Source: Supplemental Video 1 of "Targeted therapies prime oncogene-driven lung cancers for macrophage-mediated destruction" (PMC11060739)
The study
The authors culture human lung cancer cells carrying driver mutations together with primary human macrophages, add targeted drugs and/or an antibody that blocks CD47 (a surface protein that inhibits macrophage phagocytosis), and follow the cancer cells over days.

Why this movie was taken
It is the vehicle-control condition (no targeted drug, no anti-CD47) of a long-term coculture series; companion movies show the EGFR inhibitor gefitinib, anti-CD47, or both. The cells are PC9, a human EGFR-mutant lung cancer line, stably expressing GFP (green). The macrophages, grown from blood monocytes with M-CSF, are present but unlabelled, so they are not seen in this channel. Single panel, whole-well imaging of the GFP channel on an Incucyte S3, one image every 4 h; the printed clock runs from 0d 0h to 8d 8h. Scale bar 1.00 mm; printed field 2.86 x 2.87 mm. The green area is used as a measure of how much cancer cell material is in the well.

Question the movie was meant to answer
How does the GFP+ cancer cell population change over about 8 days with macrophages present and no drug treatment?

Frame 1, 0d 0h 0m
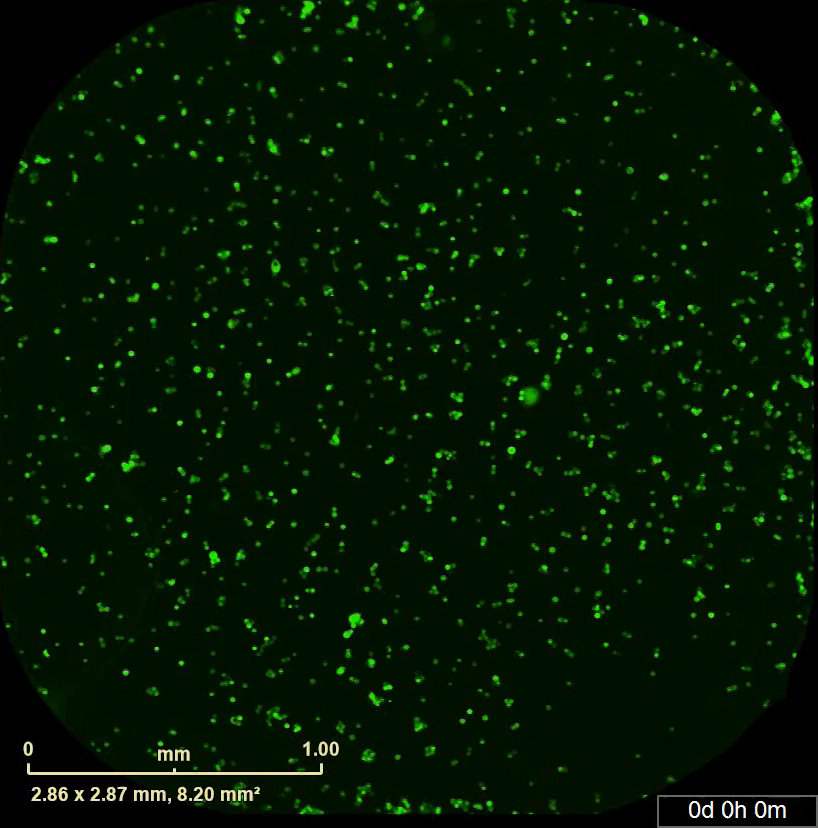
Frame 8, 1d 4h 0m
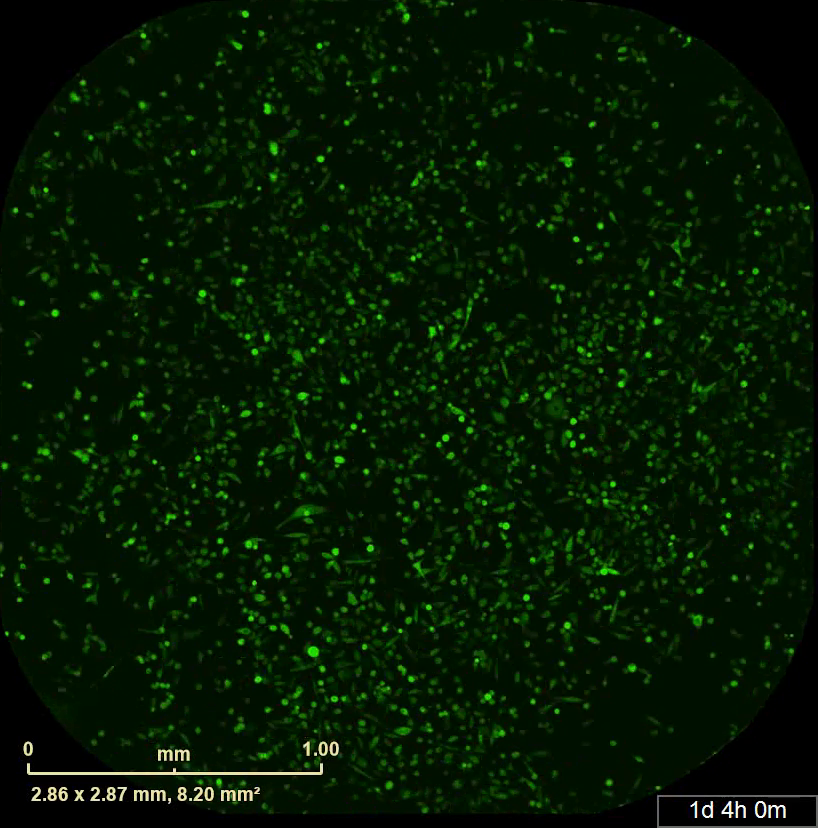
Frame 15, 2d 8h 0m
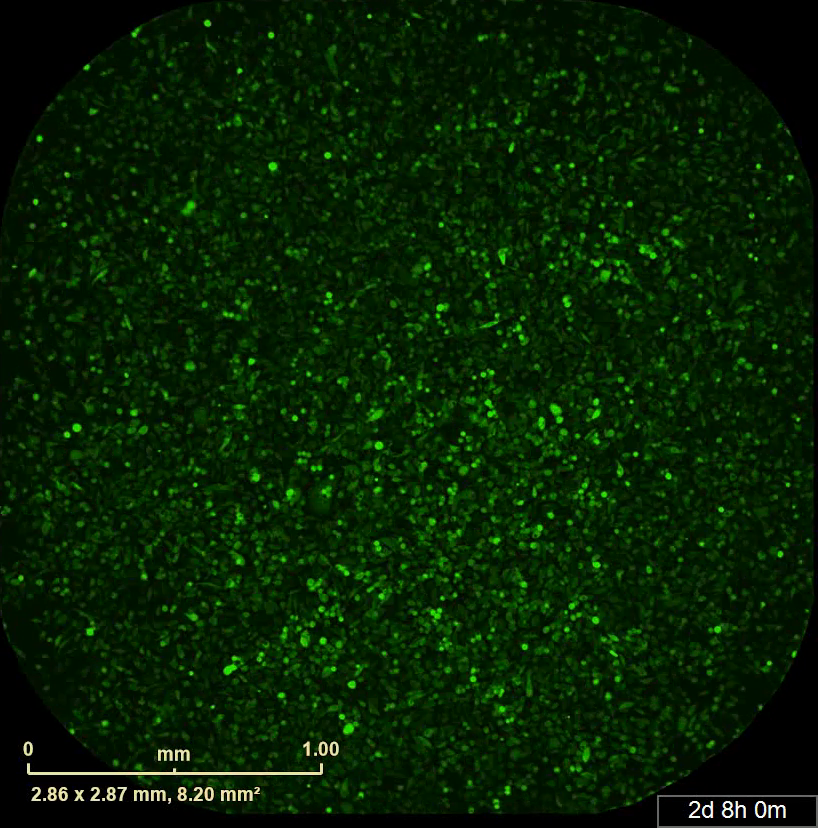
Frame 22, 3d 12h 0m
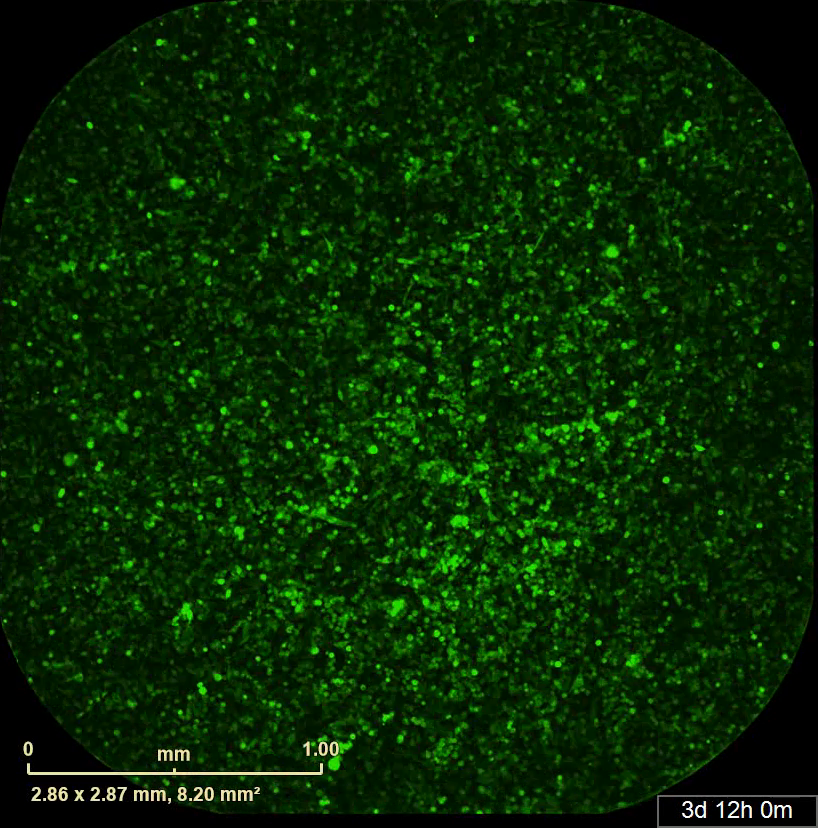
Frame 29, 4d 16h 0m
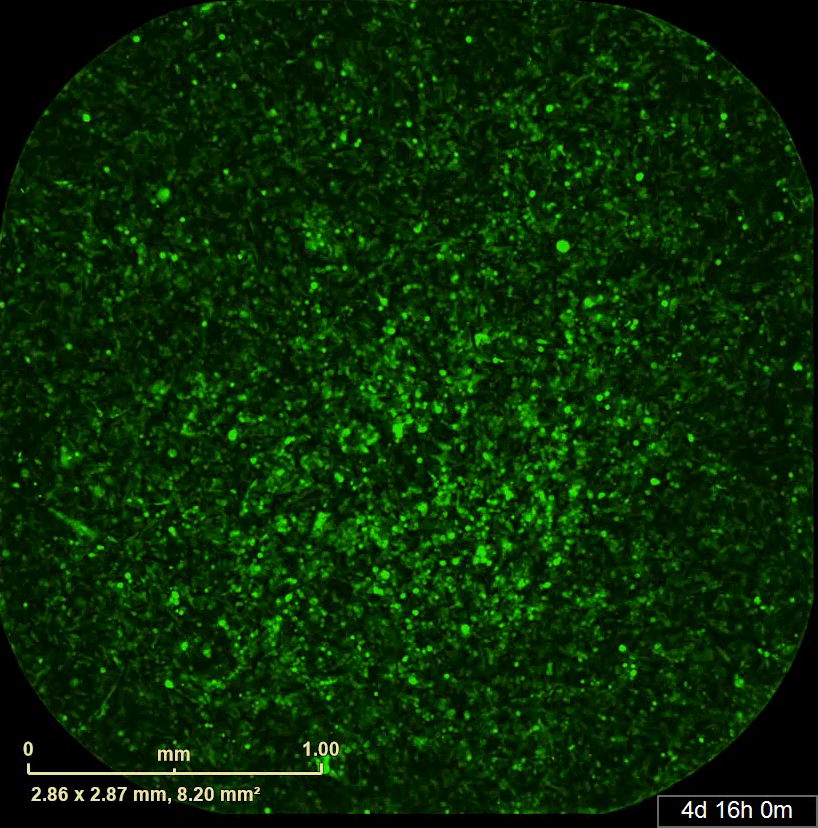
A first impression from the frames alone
A giant PC9-like cell spreads, migrates, rounds up and becomes multi-lobed: possible giant-cell division. Seen: a bright compact body at 0d 0h is star-shaped by 4 h and elongated by 8 h. A very bright cell on a consistent path stays elongated through 20 h. It is a smooth bright sphere at 1d 4h and a two- or three-lobed bright body at 1d 8h, having travelled very roughly 0.2 mm. Known: rounding followed by lobes within hours fits mitosis, and polyploid cells often divide multipolarly or fail cytokinesis. Inference: this could be one giant cell attempting division, which would make some giants cycling cells rather than inert ones. A macrophage carrying GFP would not be expected to do this. Clumped neighbours, blebbing death or an identity swap between 4 h images are alternatives.

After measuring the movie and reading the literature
Giant cancer cell rounds up; division not shown
One unusually large, bright lung cancer cell can be followed as it spreads, crawls about 0.23 mm and rounds up, but the two-lobed shape four hours later does not show the cell had split and may just be a neighbour touching it.

Does one giant GFP+ cell in the untreated coculture attempt division in the first 32 h? The decisive tests, nuclei, spindles or matched phase images, cannot be run on this movie, and no real giant division was found to calibrate against. So division of this one cell (n = 1) is untested, not shown.

What is seen is sound. A bright body is compact at 0 h, star-shaped at 4 h, elongated or triangular until 24 h, a smooth sphere at 28 h and lobed at 32 h, about 0.23 mm away. Drift is under 2 px and few other bodies of that size exist in the well in frames 5-8. The sphere is about 42 um wide, five times the median area of round objects in its frame. It is most likely a living giant PC9 cell, though a GFP-laden macrophage is not excluded.

The lobed shape is the weak step. There are two lobes, not three: 100.6 and 38 px, against 102.6 px for the sphere. Synthetic splits of that sphere, measured the same way, give a large lobe of 60-65 px for equal halves and up to 91 px for 80:20; none gives 101 plus 38. If lobes stay roughly spherical, an ordinary volume-conserving division is therefore unlikely; flattened daughters could evade this test.

A touching neighbour would explain the extra area, and a bright cell lay 19 px away at 28 h, with signals that sum to within 7%. This evidence is soft. That cell was smaller and dimmer than the lobe, 68% of similar cells also lose a match within 20 px over 4 h, and a small cell 16 px from its place at 32 h may be it. I favour an undivided giant with a neighbour at about 45%, against 25% for unequal or failed division.

Later frames do not settle it. A bar and a fan-shaped cell appear at 36 h, a second full-size sphere at 40 h and a three-body chain at 44 h. The chain looks like a split of the second sphere, but sphere plus the other bright cell at 40 h equals the chain's signal, and a large body is present again at 52 h.

In other wells, 0 of 4 hand-checked sites showed clear daughters, and 0 of 9 further sites in this movie. One giant sphere here stayed round for ten frames, so rounding alone is not mitosis.

The source paper measures GFP+ area. Figs 1-4 and 6 and Supplemental Figs 2 and 7 show whole wells only; S7 includes phase, at day 6.5. Cycling giant cancer cells are already described with nuclear markers. This is an ordinary, unresolved single event.

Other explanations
Shares add with the 45% to 100%.
1. Unequal or failed division at f8-f9, 25%. FOR: one-frame rounding between spread states; two large bright cells at f10 where one was evident before; weak neighbour evidence. AGAINST: no shrinkage, and total volume rises about 20% (area^1.5).
2. Identity swap from f8-f9 on, 15%. FOR: 4 h interval, crowding. AGAINST: hardly any other candidates in f5-f8.
3. GFP-laden macrophage, 10%. FOR: unlabelled macrophages present; 2.85% GFP+ with PBS in a 2 h assay (Fig. 2D); spreads before its neighbours. AGAINST: even, very bright, perfectly round.
4. Dying cell/blebs, 5%. AGAINST: bright spread cells at f10; one gefitinib giant that did disappear became diffuse and hollow first.
Separate question, a later split at f11-f12, about 25%. FOR: no body in the f12 chain matches the 118 px sphere (66, 64, 47). AGAINST: a second bright cell was there at f11, and sphere plus that cell (19.4k + 9.8k) equals the chain (29.4k); a 105 px body is present again at f14.

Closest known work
Nearest: PMC9957731 (opened, passages): ovarian carcinoma giant cells in long time-lapse with nuclear and spindle markers; multipolar endomitosis and mitosis without cytokinesis. Same idea, nuclei resolved, different tumour. 
PMC13325660 (opened, passages): spontaneous multipolar mitosis in untreated MCF10A, about 1-2%, with surviving daughters and cytokinesis failure; not giant lung cancer cells.
PMC6199859 (opened, passages): A549 lung giants induced by staurosporine; divisions nearly absent in drug, resumed after removal (up to 3% by 48 h); drug-induced.
PMC6721694, PMC8334289 (abstracts only): heat-induced multipolar division; irradiated giants proliferating by neosis.
Left as new: only the setting (untreated PC9 with macrophages), n = 1, division unproven. No such case found in five searches.

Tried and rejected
Three lobes at f9: rejected, mask artefact (a check against 26). Drift or repeated frames: rejected. Neighbour disappearance as strong proof: rejected, base rate 68%. Signal conservation as decisive: rejected, since the same cell reads 26.4k spread (f7) and 18.7k round (f8) through display compression. Real giant division as positive control: none found, replaced by synthetic splits. Giant sphere equals mitosis: rejected, one stays a sphere through f28-f37. Lineage after f13: abandoned, too crowded. First script failed on a missing module.

